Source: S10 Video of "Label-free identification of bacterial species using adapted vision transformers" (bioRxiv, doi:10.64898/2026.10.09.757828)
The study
The authors train deep learning models to name bacterial species from phase-contrast time-lapses of cells in narrow microfluidic traps ("mother machine"), with medium flowing past. They also test the models on images filtered to mimic a microscope objective with a lower numerical aperture (NA).

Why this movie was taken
It is an example recording from the Blood dataset: Klebsiella pneumoniae clinical isolate EL4991, spiked into donor blood, recovered by centrifugation, blood-cell lysis and volume reduction, loaded into the chip and grown there for 60 min before detection and imaging. No stain or fluorescent label; grey levels are phase contrast (100x oil objective, NA 1.45). The 15 columns show one isolate at different NA levels: unfiltered NA 1.45 at left, then simulated NA 1.40 and 1.30 down to 0.10 at right, made by Fourier-domain filtering, not by new imaging. One frame per minute, 0 to 54 min (printed clock). No scale bar.

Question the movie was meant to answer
What do the bacteria in the trap do over time, and how does the visible detail depend on the simulated NA?

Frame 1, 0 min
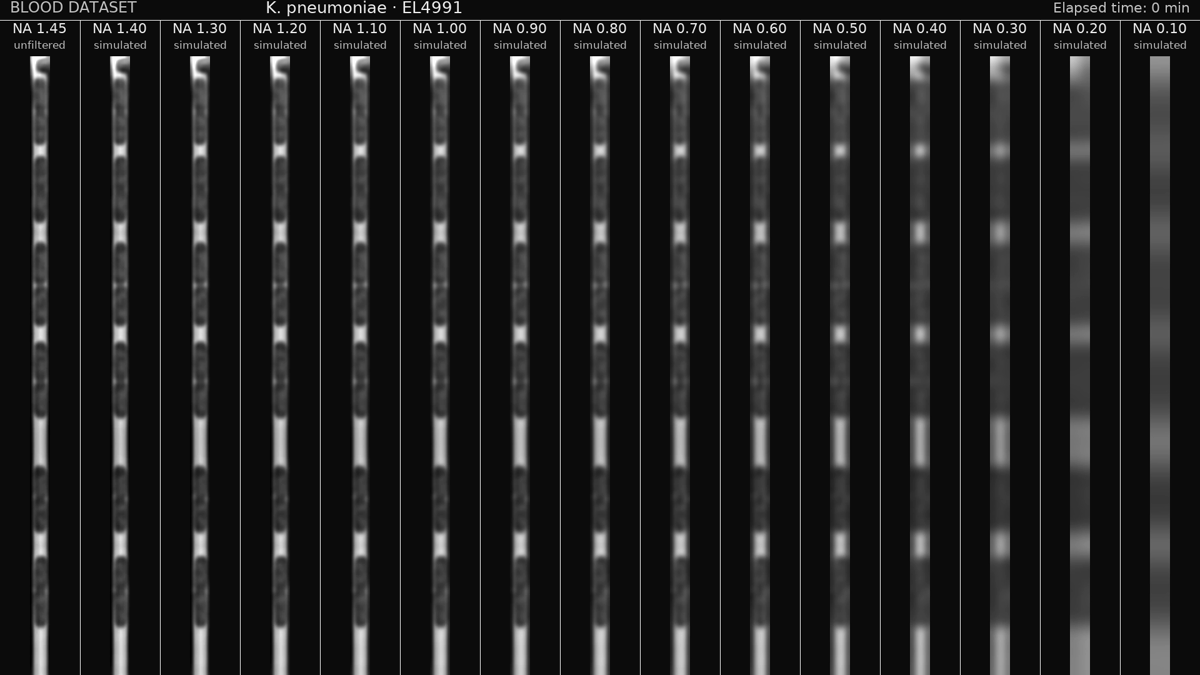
Klebsiella pneumoniae is a non-motile, usually encapsulated Gram-negative rod, and here a single-file row of these cells sits in a trap about one cell wide. Flowing medium supplies nutrients, so well-fed rods should lengthen by inserting wall along their sides, then build a septum at midcell, where FtsZ organises the division machinery. Confinement turns that growth into movement along the trap. The dark wedge beyond the innermost cell is probably the stop that, in an earlier species-identification study with this kind of chip, holds cells while fluid passes by (PMC12416834). The movie asks whether cells recovered from blood grow this way, and how much of it survives as simulated NA falls.

After 60 min on the chip, the cells look intact and at different stages of the cycle. Six main rods are uniformly phase-dark, implying dense cytoplasm with no obvious lysis. The third from the inner end has a bright notch across its middle, so it is well into septation; the fourth has a weaker midcell band, consistent with an earlier septum. The first and fifth have only very faint notches at the envelope, and the second shows none. Phase-bright spaces of unequal length separate the cells. A capsule would be hard to see in phase contrast, so these gaps do not measure it.

The septal bands fade around NA 0.50–0.40, whereas cell-to-gap alternation persists to about 0.20. At 0.10 individual rods are no longer distinguishable. Growth itself cannot be judged from one frame.

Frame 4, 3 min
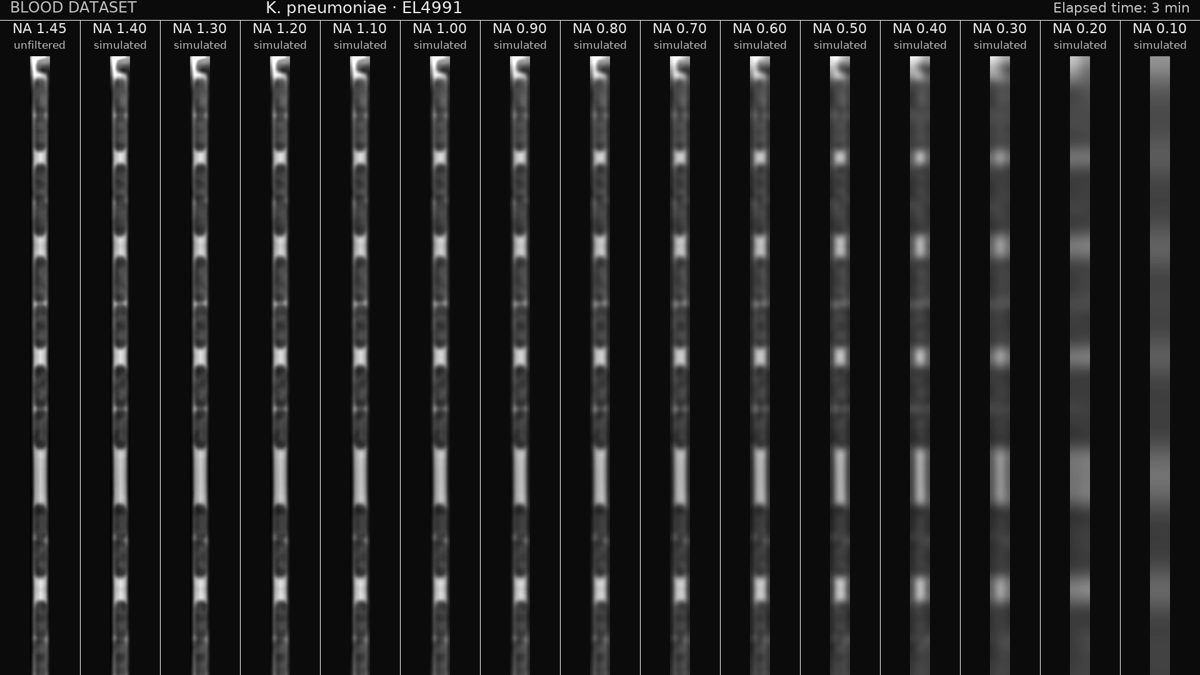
The bacteria are growing quickly and still dividing, so recovery from blood has not stopped their cycle. Each of the five rods that stay fully in view lengthens by roughly a tenth in three minutes, which would mean a doubling time of about 20–25 min if sustained. Elongation adds up along the file: the top cell barely moves, while the sixth is carried far enough for its lower pole to leave the view.

The gaps do not close under this growth, and the widest even lengthens. Medium trapped between close-fitting cells may pass on the push like a piston; capsule or other unseen material could also keep them apart.

The third cell's septum sharpens and the fourth's strengthens, consistent with ongoing constriction, but no daughters have separated. Faint midcell bands in the first, fifth and sixth cells suggest earlier septation. The maturing third-cell septum now remains faintly detectable at NA 0.40, so the visibility limit depends on division stage.

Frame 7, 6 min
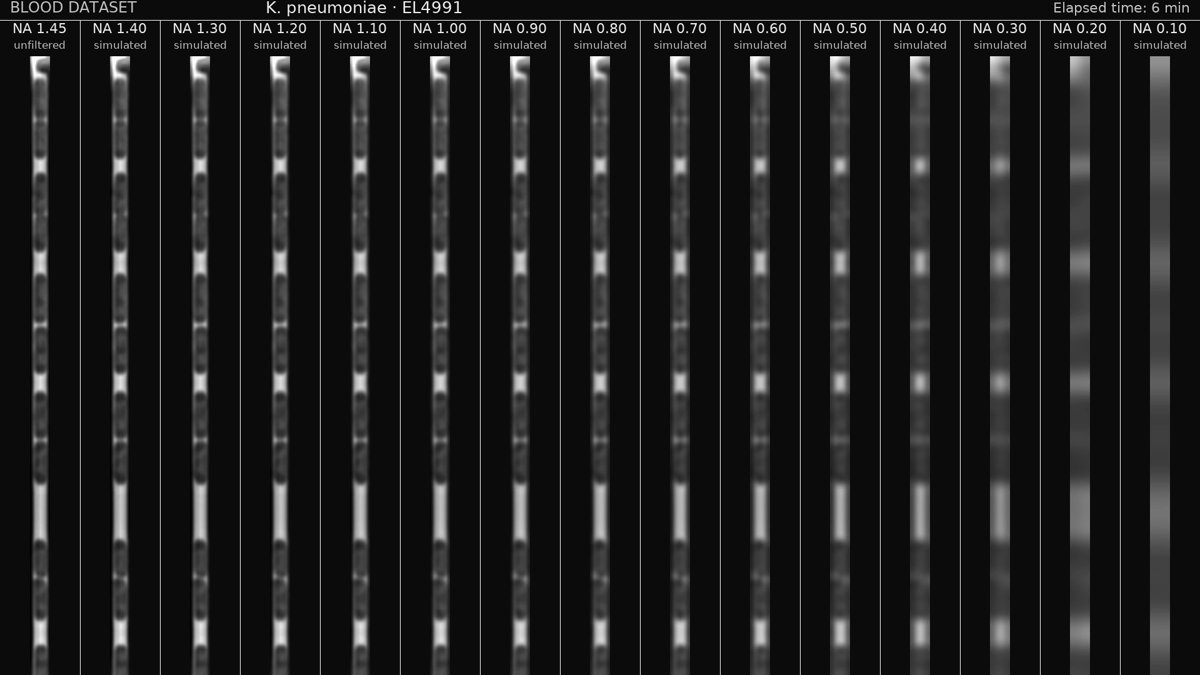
The file is still growing at its earlier rate, and the early midcell marks are maturing into septa. The five fully visible rods each lengthen by about 9–11% in three minutes. The top cell grows about as fast as the fifth, so there is no sign of nutrient shortage along this stretch. Their combined growth carries the sixth cell mostly out of view, and the gaps stay open or widen slightly.

The bands in the first and fifth cells sharpen, which supports reading them as early septa, and the second cell now gains a faint one. The third and fourth cells, the longest, have the strongest septa. This fits length and division advancing together, as in other rods. The third septum is a bright line across the full width, probably from deep constriction between new poles, but the daughters remain pressed together, so complete separation is unproven.

The fourth cell's septum is now also faintly detectable at NA 0.40, while earlier bands fade sooner.

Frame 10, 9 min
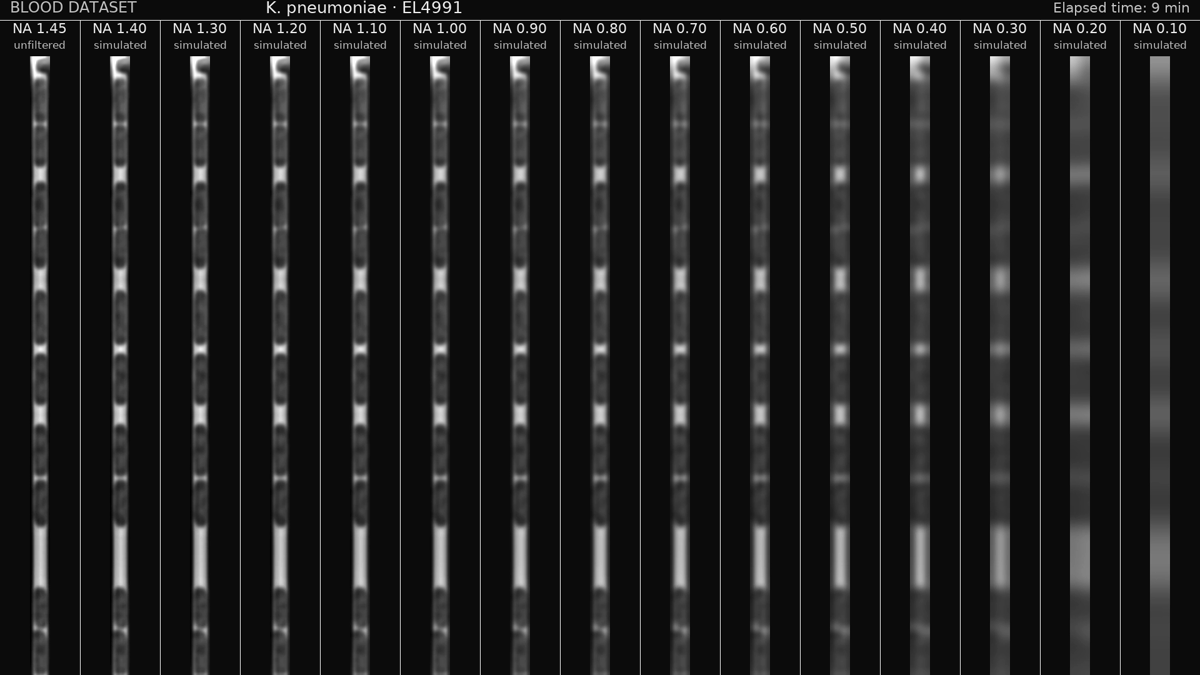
The third cell has now divided. Between 6 and 7 min its septum opens into a full-width gap, which widens through 9 min and confirms that the early notch was late septation. In related rods, amidases split the shared wall and the outer membrane folds in to cap the new poles; that probably happened here, though it is not visible. The daughters are nearly equal, as expected of a midcell septum, and neither shows a new midcell band.

The gap between the daughters widens although nothing visible pushes them apart. Medium seeping past the cells, or unseen capsule, could help fill it.

The other fully visible cells lengthen by about 8–11%, so growth continues. The sixth cell, however, leaves view between 6 and 7 min faster than growth explains: the fifth cell jumps outward in that minute and the long gap behind it lengthens by nearly a fifth, then shortens again. An exiting cell may thus briefly draw on its neighbour. The fourth cell reaches the length the third had just before separating, and its septum brightens, so it is probably next. The second cell's septum also sharpens.

Separation makes division detectable at NA 0.30 and faintly at 0.20, well below the limit for early septa.

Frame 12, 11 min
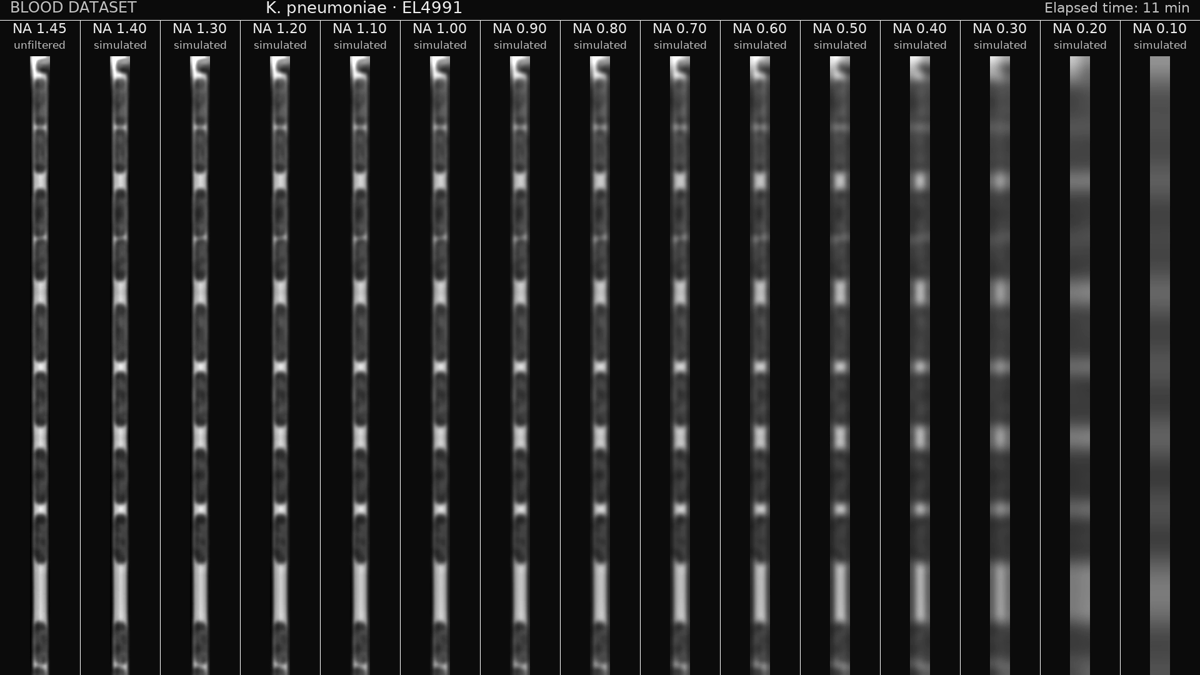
The fourth cell has now divided, as its bright septum and length suggested. Its septum is still a thickening bright line at 10 min, but by 11 min a clear full-width gap separates two rods with rounded ends. Constriction takes many minutes while the final split takes about one, probably because the last shared wall is cut only once the new poles are nearly built. The upper daughter is slightly longer, so the septum lay just off centre.

The long gap below the lower daughter shortens slightly as the pair parts, so some of the medium there has probably been displaced. This limits the piston idea, because trapped medium would keep its length; some fluid must leak past the cells.

The first two cells and the third cell's daughters each lengthen by about 7% in two minutes, so division has not slowed growth, and the doubling time stays near 20 min. The first and second cells keep their septa but have not separated; the fifth's strong septum nears the edge of view.

As before, separation makes division visible at NA 0.30 and faintly at 0.20.

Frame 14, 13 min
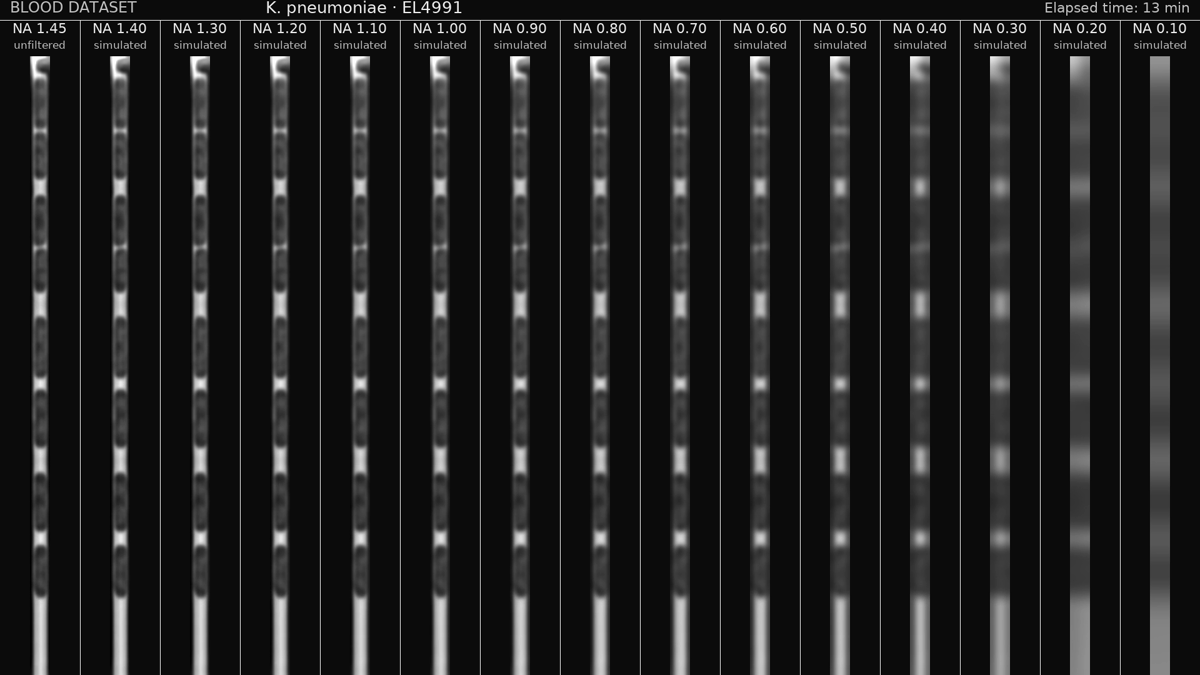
The fifth cell has been carried out of view toward the presumed trap mouth, too fast for growth alone. Its upper pole was still well inside the view at 11 min, yet only medium remains beyond the fourth cell's daughters at 12 min. Flow at the mouth probably drew it out, so whether it finished dividing is unknown.

The fourth cell's lower daughter advances about three times farther in that first minute than in the next, and the gaps on either side of its upper sister widen. This suggests the departing cell reduced resistance or pulled fluid behind it: leaky coupling rather than a rigid piston.

Growth continues, with the remaining rods lengthening by roughly 5–7% in two minutes and no new separation. The first two cells keep bright, full-width septa, so they are probably the next to divide.

These septa remain faint at NA 0.40, with a trace at 0.30, whereas the empty end shows clearly at 0.20 and as a brighter zone at 0.10.

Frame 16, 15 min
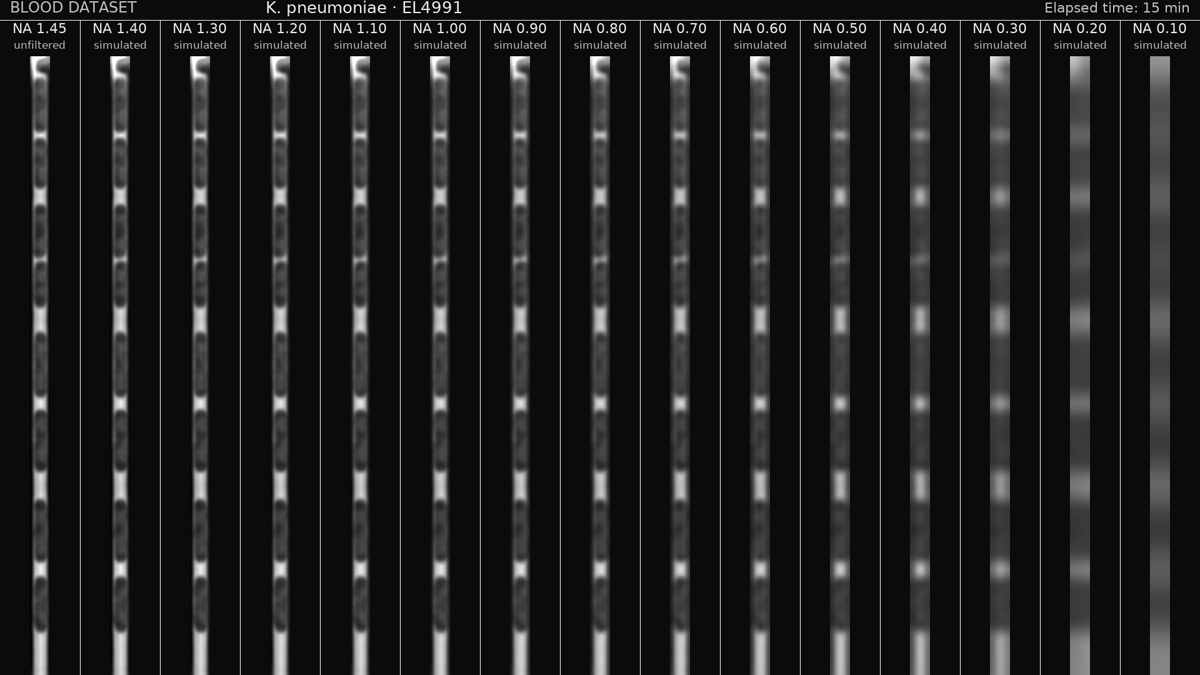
The first cell, at the inner end of the file, has now divided. Its septum is still a thin line at 13 min but brightens and roughly doubles in thickness by 14 min, and the narrow full-width gap persists at 15 min, so the final split again took about one minute. The daughters are nearly equal, and the upper one stays in place while the lower is carried outward. Its faint envelope notch was already present at the start, so septation took at least 14 min. The second cell, whose notch appeared later, remains joined at a bright septum, so the cells are separating in roughly the order they began septating.

All the rods keep lengthening, by roughly 5–6%. The lowest cell now advances without the earlier exit-linked jump, so growth again appears to drive the file. Slightly widening gaps add to that movement, again pointing to leaky coupling through the medium.

The new separation shows as a faint band at NA 0.30 and is barely detectable at 0.20, while the second cell's septum fades near 0.40.

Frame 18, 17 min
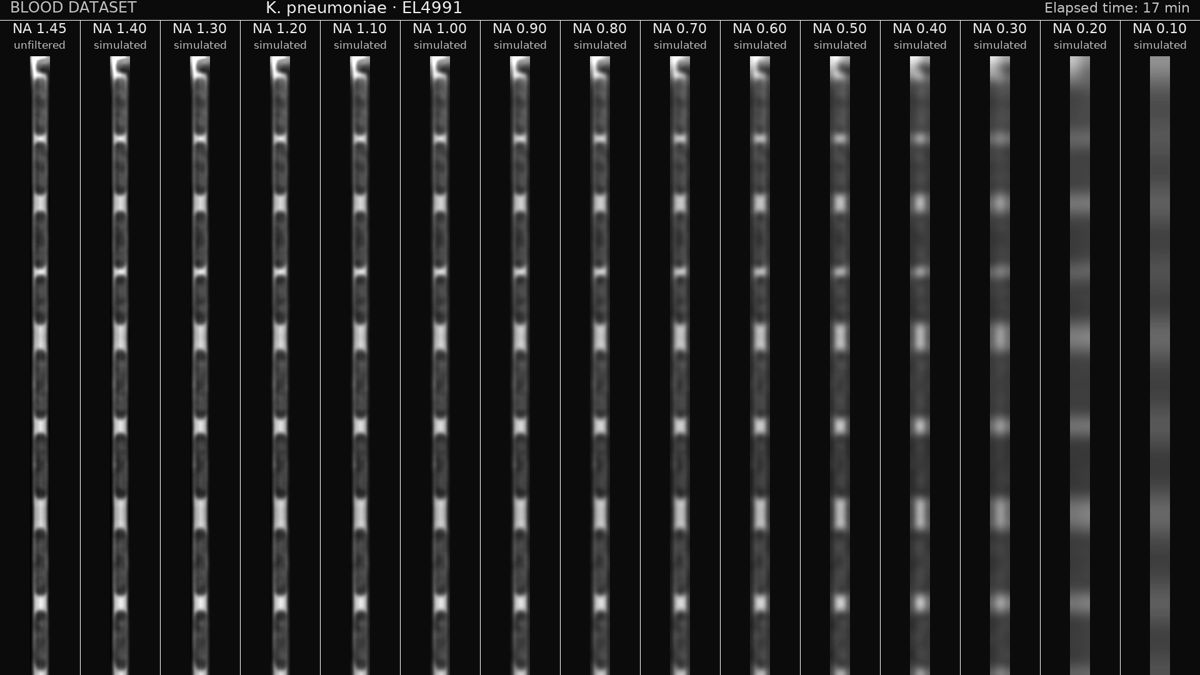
The second cell has now divided, so all four founders still in view have each produced two daughters. Its septum is still a thin, slightly tilted bright line at 16 min but a full-width gap by 17 min, again showing a fast final split after slow constriction. Its first faint envelope notch dates from about 2–3 min, so septation took roughly 14–15 min, in line with the first cell's minimum of 14. This suggests similar septation pacing despite their different starts. The upper daughter is somewhat longer, as its septum was already slightly off centre.

All eight rods lengthen by about 4–8%, so growth continues through separation. Their elongation accounts for roughly three-quarters of the lowest cell's advance; widening gaps supply the rest, carrying its outer pole to the edge of view. The third cell's daughters, about 10 min after separation, are the longest rods but show no clear midcell band, so a second septation is not yet evident.

The new gap is a faint band at NA 0.30 and barely detectable at 0.20.

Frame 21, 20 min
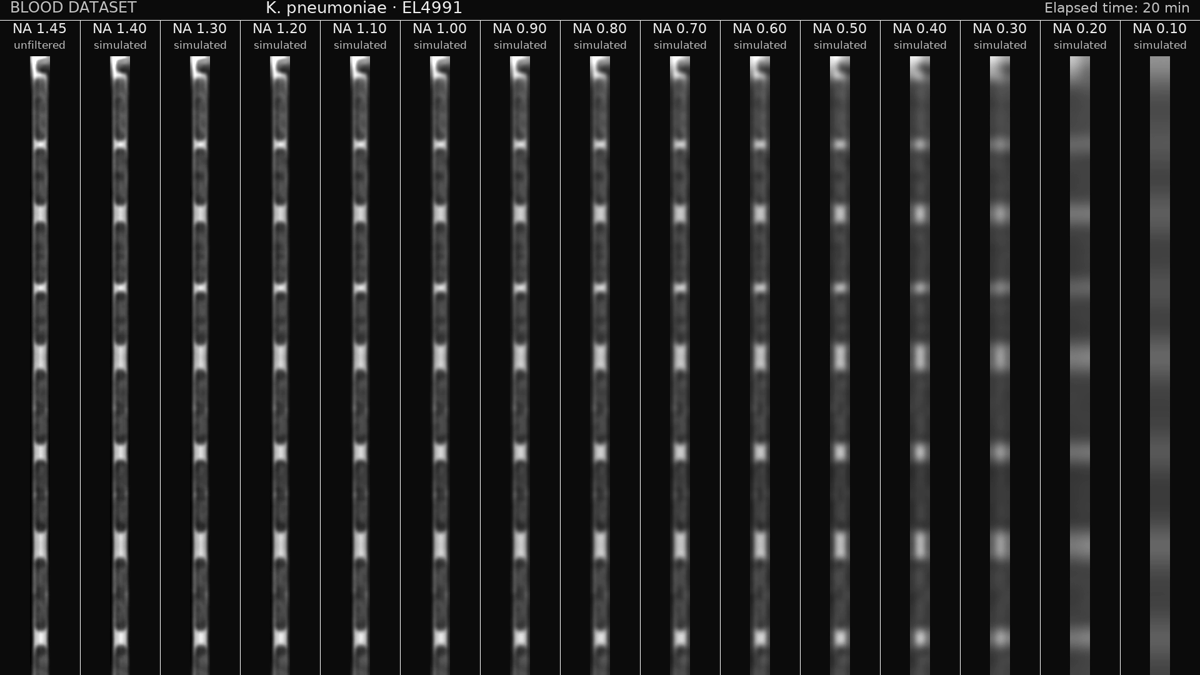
The file is in a growth phase between rounds of division: no cell separates, but the seven rods still fully in view each lengthen by roughly 8–11% in three minutes, a doubling time of about 20–25 min. The oldest daughters, those of the third cell, may be starting the next round. Faint marks appear at their midpoints by 19–20 min, about 12–13 min after they separated. These could be early septa, but they are weak enough to need confirmation. The younger daughters show no convincing bands, as expected if each lineage keeps its own timing.

Elongation now accounts for all of the outward movement, pushing the lowest cell partly out of view. Most gaps hold their length, and the long one above the fourth cell's daughters shortens, so medium probably leaks past the rods. The earlier gap widening was therefore not a constant part of transport.

The possible new septa are lost by about NA 0.60–0.50, whereas the completed separations remain visible at 0.30.

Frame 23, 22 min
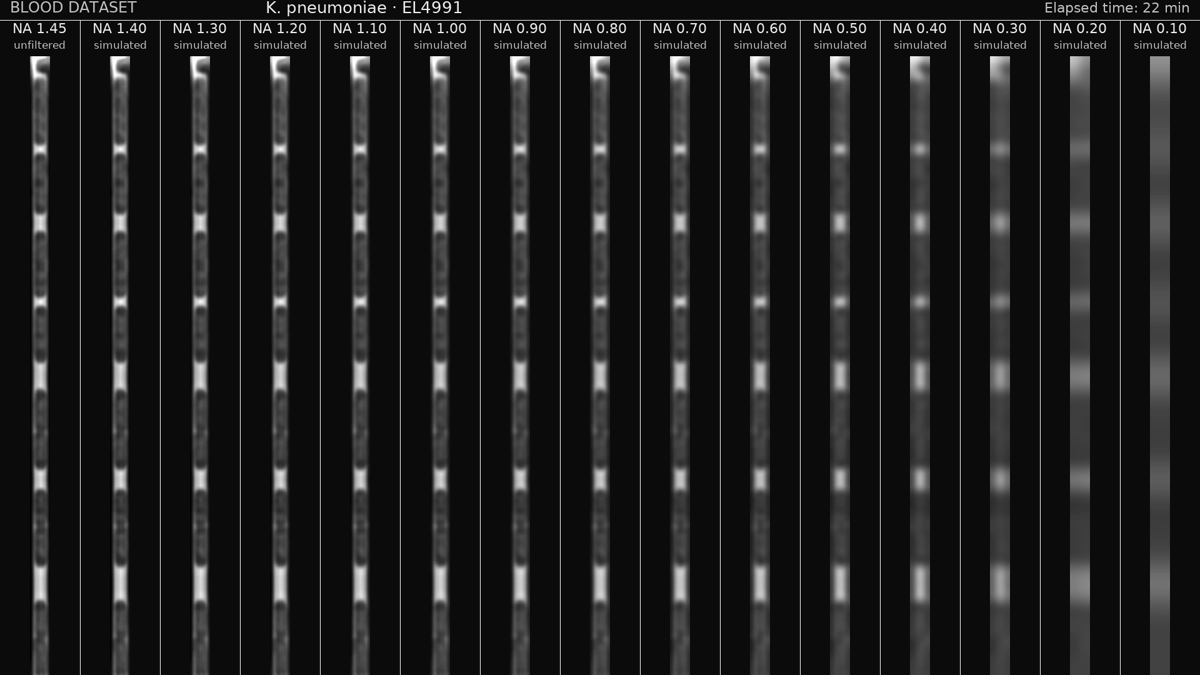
The third cell's daughters have entered a second round of septation, so the weak marks seen at 19–20 min were probably early septa. In both, the marks persist and strengthen, with small bright notches at the cell edges that suggest the envelope is starting to constrict, about 15 min after these sisters separated. The fourth cell's upper daughter, about 11 min old, has a fainter mark near its middle. The shorter daughters of the first two cells still have no clear band, so the rounds stay staggered.

The six rods fully in view lengthen by about 6–8% in two minutes, a doubling time near 20 min. Growth supplies roughly two-thirds of the outward movement; the two outermost gaps widen to supply most of the rest, mainly in the first minute, as the lowest cell leaves view. This resembles the jump at 12 min, so lost resistance or outflow at the mouth may again be drawing on the file.

The new bands fade near NA 0.60–0.50.

